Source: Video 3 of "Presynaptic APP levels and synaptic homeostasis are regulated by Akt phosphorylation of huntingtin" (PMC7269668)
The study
The authors grow mouse embryonic cortical neurons in a three-compartment microfluidic chip (presynaptic, synaptic, postsynaptic) that forms an oriented corticocortical network, film APP vesicles in axons and dendrites, and ask whether phosphorylation of HTT at serine 421 matters for APP transport.

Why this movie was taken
It compares axons of two genotypes side by side at day 13 in vitro. Left panel, wild type (WT); right panel, HTTSA, from homozygous knock-in mice in which serine 421 is replaced by alanine, so that site cannot be phosphorylated. Presynaptic neurons were transduced with a lentivirus for APP-mCherry, which marks APP-carrying vesicles; in this file signal appears dark on a light background. Axons were filmed by spinning-disk confocal in the distal part of 500 µm long microchannels, which only axons reach. The cell body side is at the top and the axon terminals at the bottom, so anterograde vesicles move down and retrograde ones up. 5 Hz for 60 s, clock printed in seconds. Scale bar 20 µm.

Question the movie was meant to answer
How do APP-mCherry vesicles move in WT and HTTSA axons, and does their movement differ in direction, speed or number?

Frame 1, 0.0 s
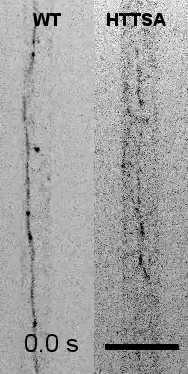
These distal axons are supply lines between cortical cell bodies and their terminals. APP, a transmembrane protein, leaves the Golgi in vesicles that, in other work, kinesin-1 carries along microtubules toward the terminal, while dynein returns APP-containing carriers to the soma. Axonal microtubules point their plus ends toward the terminal, so the active motor sets the direction. Huntingtin is a scaffold linking vesicles to both motors and dynactin; earlier studies of other cargoes found that phosphorylation at serine 421, by Akt for example, favours kinesin recruitment and anterograde travel. HTTSA neurons cannot make that modification, so the comparison tests whether APP delivery depends on it.

At the start, the WT axon already carries APP-mCherry far from the soma: several compact puncta, probably single vesicles or small clusters, sit along a continuous, weaker signal that may be dimmer carriers or APP in the axonal membrane. One bright punctum lies beside this axon, perhaps in a neighbouring one. The HTTSA channel holds at least two faint strands with short, patchy accumulations, so APP reaches the distal axon here too. Its noisier signal makes dim vesicles hard to count, so the apparent difference in number is not yet evidence of a defect. One frame cannot tell moving from paused vesicles or reveal direction.

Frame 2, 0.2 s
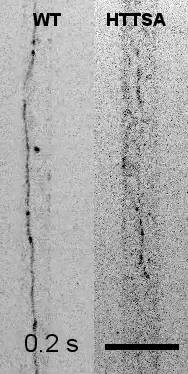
In the WT axon, at least one APP carrier is probably already travelling toward the terminal: the lower of the two neighbouring mid-axon puncta shifts by up to about 1 µm, while the one just above it stays put. A moving and a still vesicle so close together on the same axon argue against the whole axon drifting, and fit a kinesin-driven carrier running past one that is paused or tethered. One step this short gives only a rough speed, several µm/s at most, and needs later frames to confirm it. The punctum nearest the soma shifts slightly the other way, too little to call retrograde. The bright punctum beside the axon does not move, so it is probably a stationary deposit or a paused carrier.

In the HTTSA axons, the clearest mid-axon punctum also stays in place. Its neighbours change shape, but no more than the noise allows, so this interval shows no difference between genotypes.

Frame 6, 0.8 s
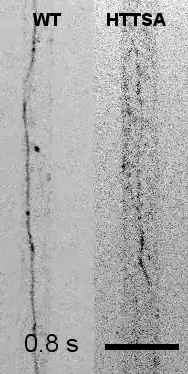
The WT axon is now clearly running APP traffic toward its terminal. The carrier just below the stationary mid-axon punctum keeps advancing, covering about 2 µm in 0.6 s, or roughly 3.5 µm/s. That lies within the 1-9 µm/s reported for anterograde APP in cortical axons (PMC3889811), and its run without reversal is what processive kinesin-1 transport would produce. Its neighbour stays still, as does the deposit beside the axon, so axon drift cannot explain the run.

The small upward shift of the punctum nearest the soma, earlier too slight to call, has continued to over 1 µm since the start, near 1.5 µm/s, so this carrier is probably retrograde and dynein-driven. The same axon would then be moving APP both ways.

An HTTSA vesicle also heads for the terminal. On the middle strand, between a parked punctum and the bend, an APP carrier advances nearly 3 µm, about 4 µm/s, while that punctum holds. Signal farther along the oblique stretch lengthens about 2 µm the same way. Kinesin can therefore probably still engage APP vesicles without S421 phosphorylation, although so short a run cannot be compared with WT.

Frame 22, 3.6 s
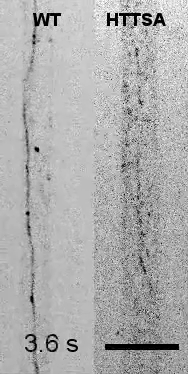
A WT APP carrier makes a long, processive run toward the terminal. It covers nearly 14 µm in 2.8 s, about 5 µm/s, with no visible stop or reversal, faster than over its first second. APP carriers this fast have been reported in other neurons, while single kinesin-1 motors in vitro usually move near 1 µm/s. Several motors, low drag or cofactors may add speed inside the axon, but the movie cannot show which. Nearer the soma, a much dimmer carrier runs terminalward at about 3.3 µm/s.

The punctum nearest the soma keeps moving somaward, 3-4 µm in this interval at about 1.2 µm/s and quicker at the end, which supports the dynein-driven reading. The mid-axon punctum never moves, so paused, anterograde and retrograde carriers share this axon.

The HTTSA anterograde carrier runs on to the bend, covering some 8 µm in the 2 s since the start, about 4 µm/s. It pauses there for about a second and starts into the oblique strand by 3.6 s. Fast terminalward APP transport is thus possible without S421 phosphorylation, at least in a short run.

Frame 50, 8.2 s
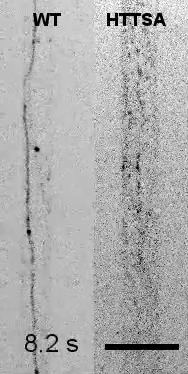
A paused APP carrier in the WT axon restarts toward the terminal. The mid-axon punctum barely moves until about 6.4 s, then hops 4-5 µm by 8.0 s, near 3 µm/s. It was therefore a loaded vesicle waiting, not a fixed deposit. Kinesin probably re-engaged or a tether let go, but the movie cannot show which. Traffic flows around it: the leading carrier keeps running at 4-5 µm/s and reaches the distal edge of the field near 8.2 s, while a dimmer carrier covers about 16 µm terminalward at 3.5 µm/s. Nearest the soma, the retrograde carrier advances another 3 µm, then slows.

In HTTSA, motors pull APP both ways. The carrier that reached the bend continues about 5 µm along the oblique strand at 2.2 µm/s until 5.6 s, then fades. Another punctum probably leaves the same region somaward, covering some 12 µm by 8 s at 3 µm/s. From about 6 s a cluster on the middle strand also moves about 5 µm somaward at 2.5 µm/s, while the neighbouring strand's punctum stays still. Neither direction therefore needs S421 phosphorylation in order to run.

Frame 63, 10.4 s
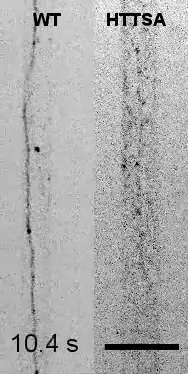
Dynein-driven return of APP probably still works in the HTTSA axon. The short cluster on the middle strand separates into two carriers: one stays level with the still punctum on the neighbouring strand, while the other pulls away toward the soma. It covers 7-8 µm from 8.2 to 10.4 s, about 3.4 µm/s, without a visible stop. That steady progress supports the earlier retrograde reading, with a faster run than first estimated. Two vesicles on one path, one moving and one parked, point to regulation of each vesicle's motors or tethers rather than strand drift.

In WT, the restarted mid-axon carrier has halted, holding its new position throughout. Its restart was therefore a short hop between pauses, perhaps because kinesin detached or a tether caught it. A dimmer carrier on its somal side moves the other way, about 4 µm toward the soma at 1.7 µm/s, so dynein is active right beside the stalled vesicle. The retrograde carrier nearest the soma is also still leaving, and the one that reached the distal edge waits there.

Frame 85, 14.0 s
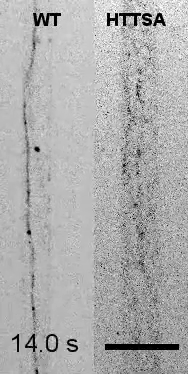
An APP carrier in the distal WT axon probably changes direction, suggesting that one vesicle can carry both kinesin and dynein. A faint punctum advances 2-3 µm toward the terminal by 11.4 s and dims there for about a second. A brighter punctum at nearly the same place then retreats about 2.5 µm toward the soma between 12.4 and 13.2 s and pauses. A motor switch on one vesicle would explain this, but a second, retrograde carrier arriving from the terminal side would look the same. Purified dynein and kinesin sharing one vesicle do reverse without any regulator (PMC10662051).

Elsewhere on this axon, the dim carrier somaward of the stalled one creeps on toward the soma near 1 µm/s, and from 12.6 s a new carrier enters from the soma at about 4 µm/s. The mid-axon carrier and the deposit stay put.

In HTTSA, the leading retrograde carrier runs another 12 µm at 3.3 µm/s. The vesicle that had stayed behind now follows at about 1 µm/s, and a third trails it near 2 µm/s, all toward the soma. Dynein is thus working repeatedly here.

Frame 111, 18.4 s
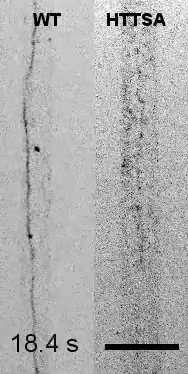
Kinesin and dynein are both busy on the WT axon. The carrier that entered from the soma runs about 20 µm terminalward by 18.4 s at 4.1 µm/s, and another covers about 14 µm in the distal axon from 14.2 to 17.4 s at a similar speed. The carrier that may have reversed leaves its pause site and moves 7-8 µm somaward by 17 s, near 3 µm/s, crossing the second runner. A dim retrograde carrier also advances 8 µm at 1.8 µm/s. Meanwhile the halted mid-axon carrier only creeps about 1 µm toward the terminal, perhaps through brief kinesin engagement against a tether or opposing dynein.

In HTTSA, the leading retrograde carrier runs about 8 µm more at 3 µm/s, passing a parked punctum, and is lost near the soma end at 17 s. The second moves about 4 µm somaward near 1 µm/s, and the third, at 2 µm/s, catches up with it. The neighbouring strand's punctum holds, so these axons are not sliding. A punctum also steps about 2 µm terminalward after 17.2 s, a possible anterograde start, but retrograde runs dominate.

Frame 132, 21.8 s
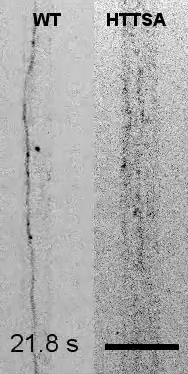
WT carriers now pass one another in both directions. The soma-derived runner covers another 14 µm terminalward at 4.1 µm/s, while the dim retrograde carrier slows and parks where the runner passes it. Farther along, the carrier that may have reversed closes on the stalled mid-axon vesicle from the terminal side by 20 s, and at 21.2 s a punctum leaves on its somal side at 4 µm/s. This is probably the same vesicle going past, so the stall does not block the axon; a split from the stalled vesicle remains possible.

In HTTSA, dynein still returns APP: the slow middle-strand carrier moves about 5 µm closer to the soma at 1.6 µm/s. Terminalward transport is visible too. A punctum on the middle strand runs nearly 6 µm between 18.4 and 21 s at about 2.2 µm/s and stops near a parked cluster. On the left strand, an APP carrier parked near the soma end since early in the movie sets off and advances about 3 µm, speeding up as it goes. Kinesin therefore engages some vesicles without S421 phosphorylation, at about half the speed of the WT runner.

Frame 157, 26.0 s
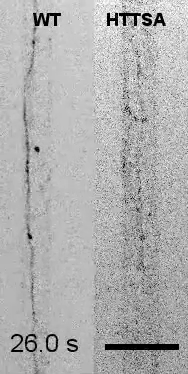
APP keeps moving both ways in each genotype, around vesicles that stay parked. In WT, the retrograde carrier that emerged beside the stalled one runs about 16 µm somaward at 3.8 µm/s, crossing the terminalward runner near 23.4 s without either visibly stopping. That runner covers 7 µm more and probably reaches the stalled carrier by 26 s. The slow retrograde carrier resumes at about 1 µm/s after a pause, and a dim punctum leaves the same place toward the terminal near 1.2 µm/s. The mid-axon carrier keeps its place, which suits a tether or balanced motors.

In HTTSA, the left-strand carrier makes a clear anterograde run, covering about 10 µm at 2.5 µm/s. It shows that kinesin can move APP over some distance without S421 phosphorylation, although more slowly than the WT runner. From 23 s another carrier leaves the junction of the strands up the same branch toward the soma, near 1 µm/s. The slow middle-strand carrier stops its retrograde movement and drifts back about 2 µm terminalward. The long-parked left-strand punctum still holds.

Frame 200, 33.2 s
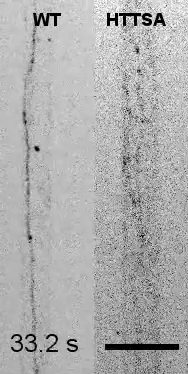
The WT axon carries several fast APP runs past its parked vesicle. The retrograde carrier covers another 16 µm by 30.4 s at 3.7 µm/s and probably reappears nearer the soma at 32.6 s. A new anterograde carrier enters from the soma at 27.8 s and travels about 23 µm by 33.2 s at 4.2 µm/s. Beyond the stalled vesicle, another runs 13 µm terminalward between 29.4 and 32.4 s, near 4.3 µm/s. The slow retrograde carrier continues below 1 µm/s. The mid-axon carrier stays fixed, so its tether or balance of motors is holding against this traffic.

In HTTSA, a carrier enters the middle strand from the soma end at about 28 s and advances 7 µm by 33.2 s, only 1.4 µm/s. Its steady, slow progress looks anterograde, as a weakly engaged or heavily opposed kinesin might produce. On the left branch, the terminalward carrier has stopped, while the retrograde one climbs about 10 µm toward the soma, also at 1.4 µm/s. A parked cluster shifts about 1 µm somaward near 30 s; other puncta hold.

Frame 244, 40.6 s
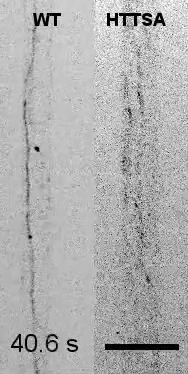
One WT APP carrier makes a long delivery run. The vesicle that entered from the soma travels another 27 µm terminalward, slowly at first, then near 4.8 µm/s from 36 to 38.8 s, then below 2 µm/s as it nears the stalled carrier. Such changes could reflect drag, opposing dynein or obstacles. The slow retrograde carrier reaches a point about 36 µm somaward of the stalled one by 37 s and parks. The faster one slows and stops closer to the soma.

The HTTSA carrier that entered the middle strand keeps heading for the terminal. It covers about 12 µm at an average of 1.6 µm/s, pausing near a parked punctum around 36 s and then running near 2 µm/s. This sustained track makes anterograde transport without S421 phosphorylation well supported, but slower than the WT run. On the left branch, one carrier climbs 10 µm toward the soma at about 2 µm/s and parks, and another runs 11-12 µm somaward from 36 to 40 s near 3 µm/s. At 40.6 s a compact punctum stands far down the oblique strand, having probably come a few micrometres from the terminal side.

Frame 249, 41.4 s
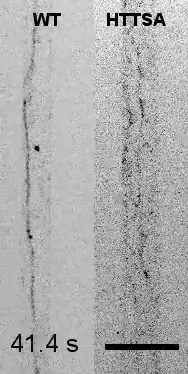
Opposed motors carry APP toward each other's ends of one HTTSA strand. The compact punctum far down the oblique strand moves about 1.5 µm somaward from 40.6 to 41.4 s, near 2 µm/s, shifting the same way in each frame. It is probably a dynein-driven carrier that entered from nearer the terminal. Toward the soma end, the carrier that has been travelling terminalward advances 1.5-2 µm more at a similar speed and comes close to a parked punctum, so their signals begin to form one elongated streak.

In WT, the mid-axon carrier stays stalled while the dimmer punctum closes on it from the somal side, covering about 4 µm in 0.8 s, near 5 µm/s. This is the anterograde carrier that had slowed earlier, now accelerating into the stall site. Kinesin-driven movement is thus visible in both genotypes here, quicker in WT.

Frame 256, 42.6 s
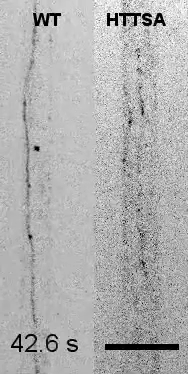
Dynein-driven return of APP is now well supported in the HTTSA axon. The compact carrier far down the oblique strand keeps moving toward the soma, covering about 3 µm from 41.4 to 42.6 s. It progresses steadily, averaging about 2-2.5 µm/s, and remains traceable throughout while the left strand's punctum holds, so neither flicker nor strand drift explains it. Retrograde motors therefore do not appear to need S421 phosphorylation to move APP. Near the soma end, the anterograde carrier advances 2-3 µm more and reaches the parked punctum; the two overlap as one elongated signal, so which vesicle moves on cannot yet be said. A cluster at the junction of the strands also edges terminalward by about 1 µm.

In WT, the dimmer carrier merges with the stalled mid-axon punctum by about 42.0 s, and nothing clearly emerges beyond it. It arrived by anterograde transport and probably paused there, perhaps at a shared obstacle or tethering site, although dimming is possible. Another punctum stands out about 14 µm somaward of it by 42.6 s, but its direction is unresolved.

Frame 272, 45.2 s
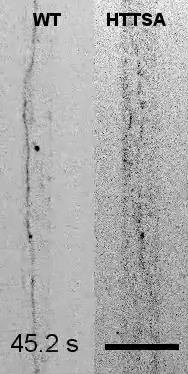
Motors move APP both ways along the same HTTSA strand. The compact retrograde carrier travels another 7-8 µm toward the soma, averaging about 2.9 µm/s. Such a sustained run is what processive dynein would produce, so retrograde transport clearly persists without S421 phosphorylation.

Three puncta move the opposite way. The long-running anterograde carrier, or one that left the parked punctum it met, advances about 5 µm at 1.9 µm/s, leaving signal behind at that site. Nearer the soma, a fainter punctum sets off at 43 s and covers about 10 µm by 45.2 s, near 4.4 µm/s, as fast as the clear WT runs. Ahead of the retrograde carrier, the cluster at the junction drifts about 3 µm terminalward at just over 1 µm/s. Kinesin therefore still moves APP in HTTSA, usually slowly but not always.

In WT, the mid-axon carrier stays stalled and the punctum 14 µm somaward mostly holds, so it was probably paused. Another appears about 12 µm terminalward of the stalled carrier at 45.2 s, with no visible approach to give its direction.

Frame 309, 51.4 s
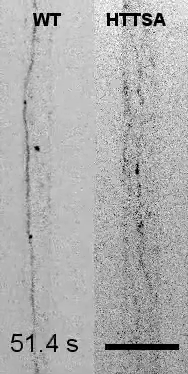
Dynein drives two APP carriers in succession toward the soma along the same HTTSA strand. The first covers about 17 µm in 6.2 s, averaging 2.8 µm/s without a visible reversal. A second, dimmer punctum becomes clear behind it by 48.4 s and advances roughly 9 µm by 51.4 s, near 3 µm/s, keeping about 15 µm behind. Similar speeds suggest similar motor sets. Kinesin works against this stream: the slow anterograde carrier advances some 11 µm at just under 2 µm/s, and the faster one behind it covers about 20 µm at 3.6 µm/s. Both meet the first retrograde carrier at 51.4 s. The drifting punctum from the junction parks after the retrograde carrier has passed it.

In WT, the punctum beyond the stalled carrier moves about 10 µm terminalward by 47.6 s at 4.3 µm/s. A dim vesicle that had been paused turns somaward at 46 s and travels about 14 µm at 2.5 µm/s. The mid-axon carrier stays stalled, as does the one about 36 µm somaward of it. Both genotypes thus move APP in both directions; direction alone does not separate them here.

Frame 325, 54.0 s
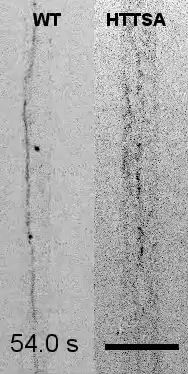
Dynein probably moves a third APP carrier toward the soma on the HTTSA axon, again without S421 phosphorylation. The vesicle comes up the oblique strand from about 51.4 s and travels some 9 µm by 54.0 s, near 3.5 µm/s.

The leading retrograde carrier meets the anterograde ones at 51.4-52 s, so their signals fuse briefly. A punctum then leaves somaward, 4-5 µm by 54.0 s, while the signal left behind creeps terminalward at under 1 µm/s. The simplest reading is two vesicles passing on one strand, though which is which cannot be proved inside the overlap. The second retrograde carrier becomes ambiguous where it reaches the punctum parked near the junction. Two more puncta move terminalward: one leaves its pause near the soma end at 52.8 s and advances about 3 µm at 2.5 µm/s, and one on the left strand covers about 3 µm near 1.5 µm/s.

In WT, the dim retrograde vesicle continues about 6 µm toward the soma at 2.3 µm/s, while the mid-axon carrier stays stalled and the one near the soma stays parked.

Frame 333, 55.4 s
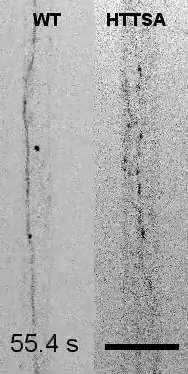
Several APP carriers move at once in the HTTSA axon, in both directions. The third retrograde carrier moves a further 4-5 µm toward the soma in 1.4 s, about 3 µm/s. The leading one also continues somaward, about 2.5 µm, near 1.9 µm/s. Between them, the anterograde signal left where the carriers met edges 2-3 µm terminalward and briefly blurs into two puncta, so passing and splitting remain hard to tell apart.

Nearest the soma, a compact punctum advances nearly 3 µm terminalward at 2 µm/s in small, consistent steps, continuing the run it began at 52.8 s. Kinesin is thus still engaging vesicles that had been parked, at a modest speed.

In WT, the dim retrograde vesicle covers about 3 µm more toward the soma at 2.5 µm/s and closes on the carrier parked about 36 µm somaward of the stalled one. The mid-axon carrier stays stalled. Dynein is therefore active in both genotypes at similar speeds in this short interval.

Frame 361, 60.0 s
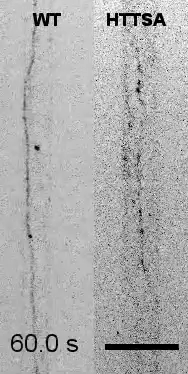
A fresh APP carrier enters the WT axon from the soma end and runs about 18 µm terminalward from 55.8 to 60.0 s, near 4.4 µm/s without a visible stop, as processive kinesin transport would produce. It dims but remains traceable to within a few micrometres of the carrier parked ahead. The mid-axon carrier stays stalled.

In HTTSA, the leading retrograde carrier covers about 12 µm more toward the soma, averaging 2.7 µm/s. The third reaches the cluster ahead by 56.5 s; at 58.2 s a punctum shoots out of the signal just somaward at over 5 µm/s, and another follows up the oblique strand near 3.3 µm/s. Terminalward, the soma-end punctum advances about 3 µm and stops at 57.6 s, and one from near the junction runs about 10 µm at 3.5 µm/s from 57 s.

Over the minute, both motors move APP in both genotypes. WT runs are mostly anterograde and near 4 µm/s; HTTSA runs are mostly retrograde, and its anterograde runs are fewer and often near 2 µm/s. That fits weakened kinesin engagement without S421 phosphorylation, though one noisy field per genotype cannot prove it.

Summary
Distal cortical axons carry APP vesicles on microtubules; in other work kinesin-1 drives them toward the terminal and dynein toward the soma, with huntingtin as scaffold. The motors are inferred here from direction.

In WT, a bright carrier ran terminalward from 0 to 8.2 s at 4-5 µm/s. About eight further anterograde runs followed at roughly 3.3-5 µm/s, two of them traceable over more than 50 µm (12.6-26 and 27.8-42 s). A paused mid-axon carrier hopped 4-5 µm at 6.4-8.0 s, crept, then stayed stalled to 60 s. Somaward carriers were fewer but clear: two slow ones near 1 µm/s (0-12 and 8-37 s) and two faster ones at about 2.5-4 µm/s (12.4-34 s, probably one vesicle, and 46-55.6 s).

In HTTSA, about a dozen carriers moved somaward, mostly at 2-3.5 µm/s (for example 6-17 s and 39-60 s), besides many parked puncta. About seven moved terminalward. One crossed 46 µm of the middle strand from 28 to 58 s at 1-2 µm/s; others ran near 2 µm/s (17-21, 19-26 and 52.8-57.6 s), and three reached 3.5-4.4 µm/s (0-2, 43-51 and 57-60 s).

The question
The movie answers partly. Both genotypes move APP both ways, so S421 phosphorylation is not required for either direction. The balance differs: traceable WT runs are about two anterograde to one retrograde, HTTSA runs nearly the reverse. Anterograde speed is typically about 4 µm/s in WT and nearer 2 µm/s in HTTSA, with fast exceptions. Retrograde speeds overlap, about 1-4 µm/s in each. Absolute numbers cannot be compared, because noise hides dim HTTSA vesicles and strands overlap, but noise should not by itself favour one direction. The pattern fits weaker kinesin engagement without S421 phosphorylation. One field per genotype cannot prove it: other WT axons filmed in the same study range from almost wholly anterograde to thoroughly mixed.

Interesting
1. WT carriers may share a pause site. The mid-axon carrier stalled where the first runner lay at 0.0 s, and two dimmer anterograde carriers reached it near 26 and 42 s, yet a retrograde one probably passed at 20-21 s. This could be a presynaptic bouton, a microtubule end or a local tether. Confidence: high for the stall, low for a special site. Test: longer kymographs with synaptophysin and EB3 markers.

2. HTTSA carriers may return in bursts. Four came up the oblique strand between about 39 and 57 s, roughly 5-7 s apart, after some 30 s with no clear entry there. This could reflect pulsed release from terminals, or chance. Confidence: high for the leading run and moderate for the others, low for pulsing. Test: photoactivate APP at terminals and compare intervals with random arrivals in both genotypes.

3. One WT vesicle may have reversed at 11.4-13.2 s and then run tens of micrometres somaward, suggesting that it carries both motors; two vesicles meeting would look alike. Confidence: low for the reversal, moderate for the retrograde run. Test: sparse photoactivation or two-colour APP-motor imaging, with and without S421D huntingtin.

4. The effect may depend on cargo. In related cortical axons HTTSA left VAMP2-carrier speed and net flux unchanged (PMC10365837), whereas APP looks biased here. Confidence: low. Test: film APP and VAMP2 together in HTTSA axons.

